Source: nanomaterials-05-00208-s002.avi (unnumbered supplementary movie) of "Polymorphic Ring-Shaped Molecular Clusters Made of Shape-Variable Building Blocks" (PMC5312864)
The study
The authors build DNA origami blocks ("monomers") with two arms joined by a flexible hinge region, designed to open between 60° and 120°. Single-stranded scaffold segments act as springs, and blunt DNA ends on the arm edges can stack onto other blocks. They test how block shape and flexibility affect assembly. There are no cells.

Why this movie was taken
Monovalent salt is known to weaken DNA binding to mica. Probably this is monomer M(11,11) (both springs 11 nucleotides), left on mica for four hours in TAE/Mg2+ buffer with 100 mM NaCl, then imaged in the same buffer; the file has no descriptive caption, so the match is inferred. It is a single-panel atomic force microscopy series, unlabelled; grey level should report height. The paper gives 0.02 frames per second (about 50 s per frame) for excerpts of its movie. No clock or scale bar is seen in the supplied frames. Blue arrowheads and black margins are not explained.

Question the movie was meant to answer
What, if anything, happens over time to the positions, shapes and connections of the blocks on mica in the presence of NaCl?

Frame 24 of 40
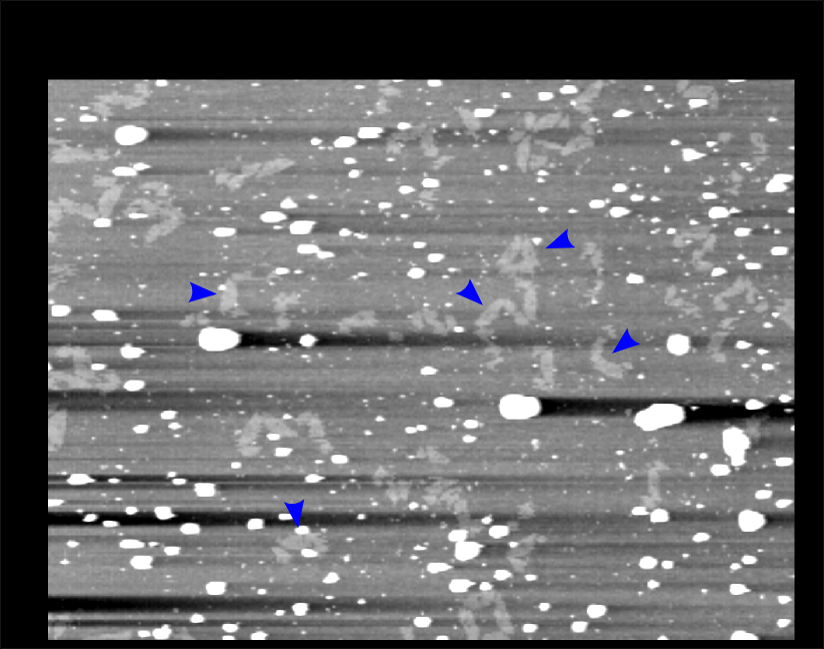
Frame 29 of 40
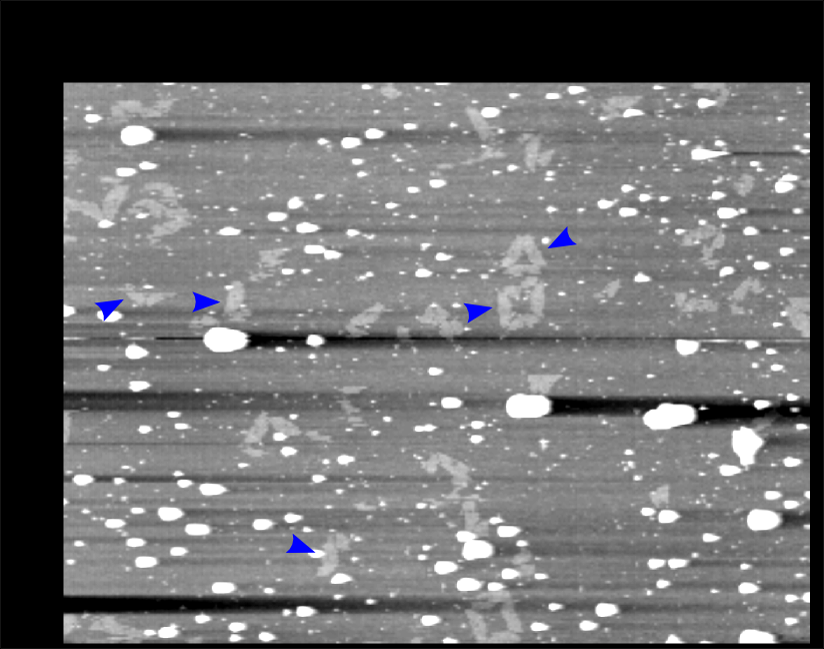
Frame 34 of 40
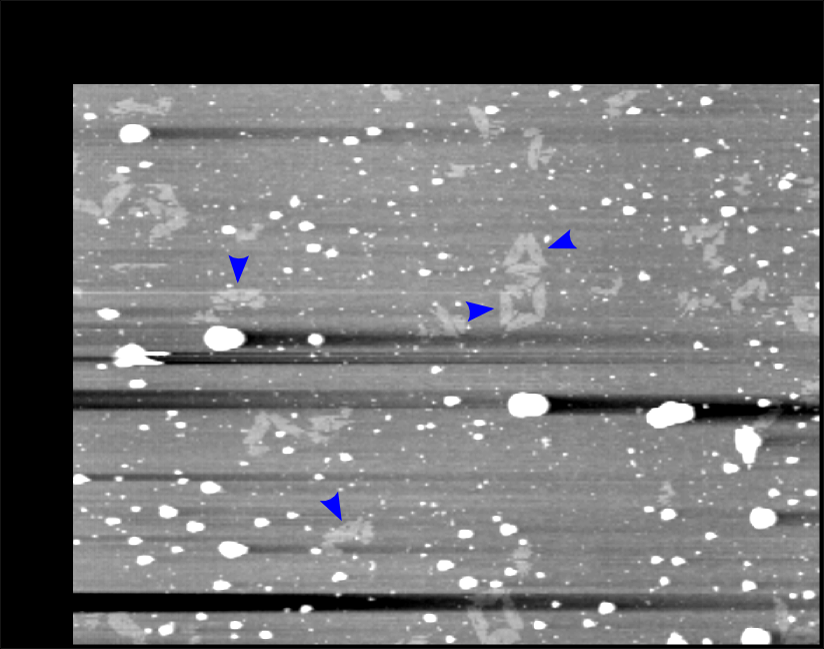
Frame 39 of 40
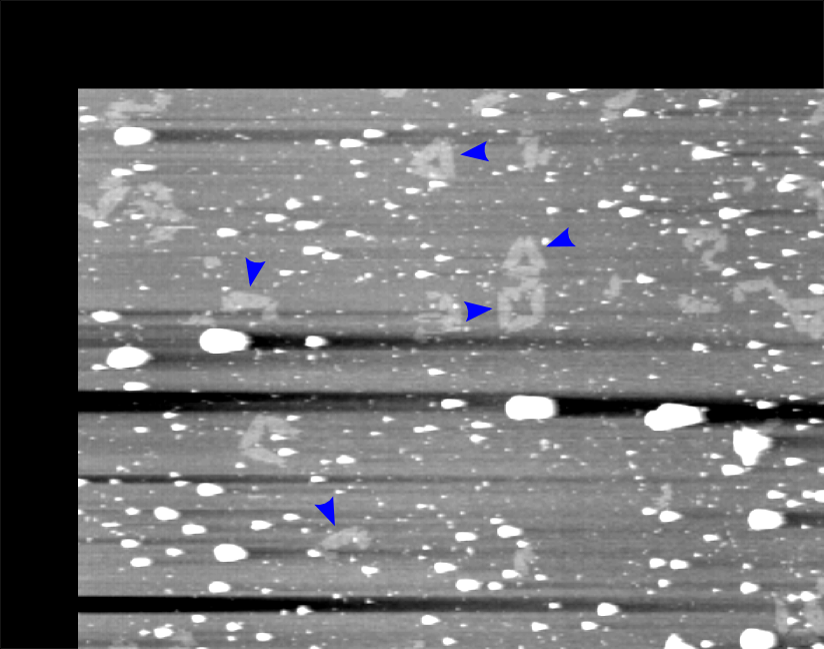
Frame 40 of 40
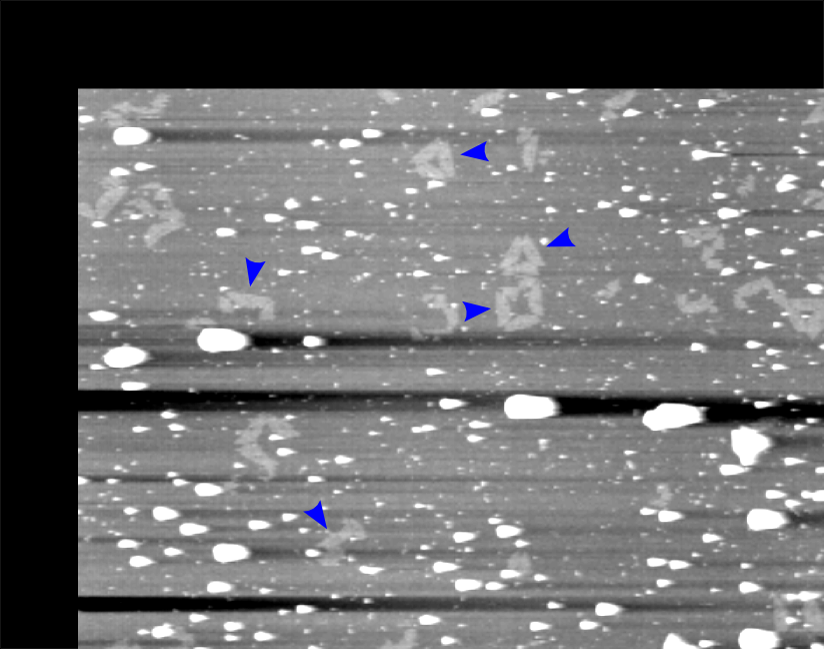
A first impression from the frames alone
An open branch closes into a four-sided ring beside an existing triangle. Seen: the branch is open in frame 26, bent inward in frame 27, four-sided around bare mica in frame 28, and still closed in frame 40. It is the best-sampled closure in the movie because the open precursor and an intermediate sit at the same site. Inference: free arms swung at their hinges, or captured a further block, until blunt ends stacked. The closed triangle next door may have held one end still and so helped closure.

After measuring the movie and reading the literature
Open DNA block chain becomes four-sided ring
On mica in salty buffer, one bent chain of DNA blocks that had stayed open for about ten minutes turned within two frames into a four-sided ring that lasted to the end of the movie, an event the authors already show in their Figure 2e.

The movie follows V-shaped DNA blocks that can swing at a hinge and stick end to end. The first reader singled out a bent chain below a triangle that becomes a four-sided ring.

First, what could not be tested or went against the reading. This is one event at one site; the second movie file is the same movie, so there is no repeat or control. Blocks cannot be followed between frames 50 s apart, and nothing controls for the scanning tip pushing the arms. When the thin tail at the lower left is counted, mean area falls across the closure, from 2067 to 1814 pixels at one threshold and at all four thresholds. The fall is within frame-to-frame scatter, but a lost or exchanged block is possible.

The shape change itself is real. In all 13 frames from 14 to 26 the site holds an open zigzag; in frame 27 its left part has swung in; from frame 28 to 40 there is a four-sided outline around bare mica. Enclosed bare area is at most 86 pixels in frames 12-26, 0 in frame 27 and 278 in frame 28. The rim falls to background in five of five frames 22-26 and in none of 13 frames 28-40. A ring that was only poorly imaged earlier is very unlikely.

The reader proposed folding of existing blocks or capture of another. Mean area does not rise at closure at any of four thresholds, whereas the same measure did catch an earlier gain at this site, from 609 pixels in frame 11 to 1578 in frame 14. A net gain of one block is thus disfavoured, and rearrangement of blocks already there is the best reading, at about 65%; exchange remains possible.

'Closed' is weaker. The top corner stays fainter than any point of the triangle's rim, and the authors call the product an open 4-mer. Hinge swinging and end stacking are inferred from the design. That the triangle helped is untested: one case, and another triangle is present by frame 36 without a closed cluster in contact.

The event is already published. Figure 2e shows this site in panels matching frames 26, 27 and 28, labelled '2-mer and 2-mer to open 4-mer'. Figures 1, 3, 4, S10, S12 and S13 do not show it. Blunt-ended origami joining and leaving lattices has also been filmed on a lipid bilayer (PMC4560778).

What is added here is a measurement showing no net gain of material, with an earlier gain as control. The finding is correct, but it is the authors' own published example.

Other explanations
Exchange: the tail piece leaves and another mobile block joins, or the tail block is lost and the rest closes. Fits the fall in tail-inclusive area and the missing tail in frame 27; about 25%. Net capture of one block at closure: predicts a rise; two additions at this site in frames 12 and 14 gave about 570 and 470 px, and no rise is seen at frames 27-28; about 8%. Already closed but poorly imaged before frame 26: rim at background in 5 of 5 frames 22-26; about 2%. Separately, as cause rather than bookkeeping: tip pushing is not excluded. Help from the neighbouring triangle is untested: 1 four-sided ring formed beside a closed triangle, no matched comparison. A triangle is absent in frame 35 and present in frame 36 away from any closed cluster in contact, so contact with one is not required; its closure itself was not sampled. Another triangle-like cluster is seen in frame 5 and broken by frames 6-7, so rings here can also open.

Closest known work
Nearest: PMC5312864, the source (opened): same event, same frames, Figure 2e. Left as new: only the area and rim measurements. PMC4560778 (opened at passages): high-speed AFM of blunt-ended DNA origami associating, dissociating, fusing and filling defects on a lipid bilayer; differs in cross-shaped blocks, lattices and surface. PMC7693582 (opened at passages): DNA ring motif with flexible joints that cites the source; no such closure in the passages read. PMC12058615, PMC9268156 and PMC11132032: abstracts only, not opened; origami lattice assembly by high-speed AFM, and reconfigurable hinge assemblies.

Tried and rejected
Fixed-box area took in speckles and nearby material; replaced by the connected piece at four thresholds. Rim profile alone wrongly passes frame 27. My first statement that area is conserved within 10-15% was too strong: it left out most of the tail, and the tail-inclusive test shows a fall, so the claim is narrowed to no net gain and its probability lowered from 80% to 65%. s003 as an independent repeat: rejected, same movie. Closure rate beside closed clusters against open mica: not computed, too few sampled events.

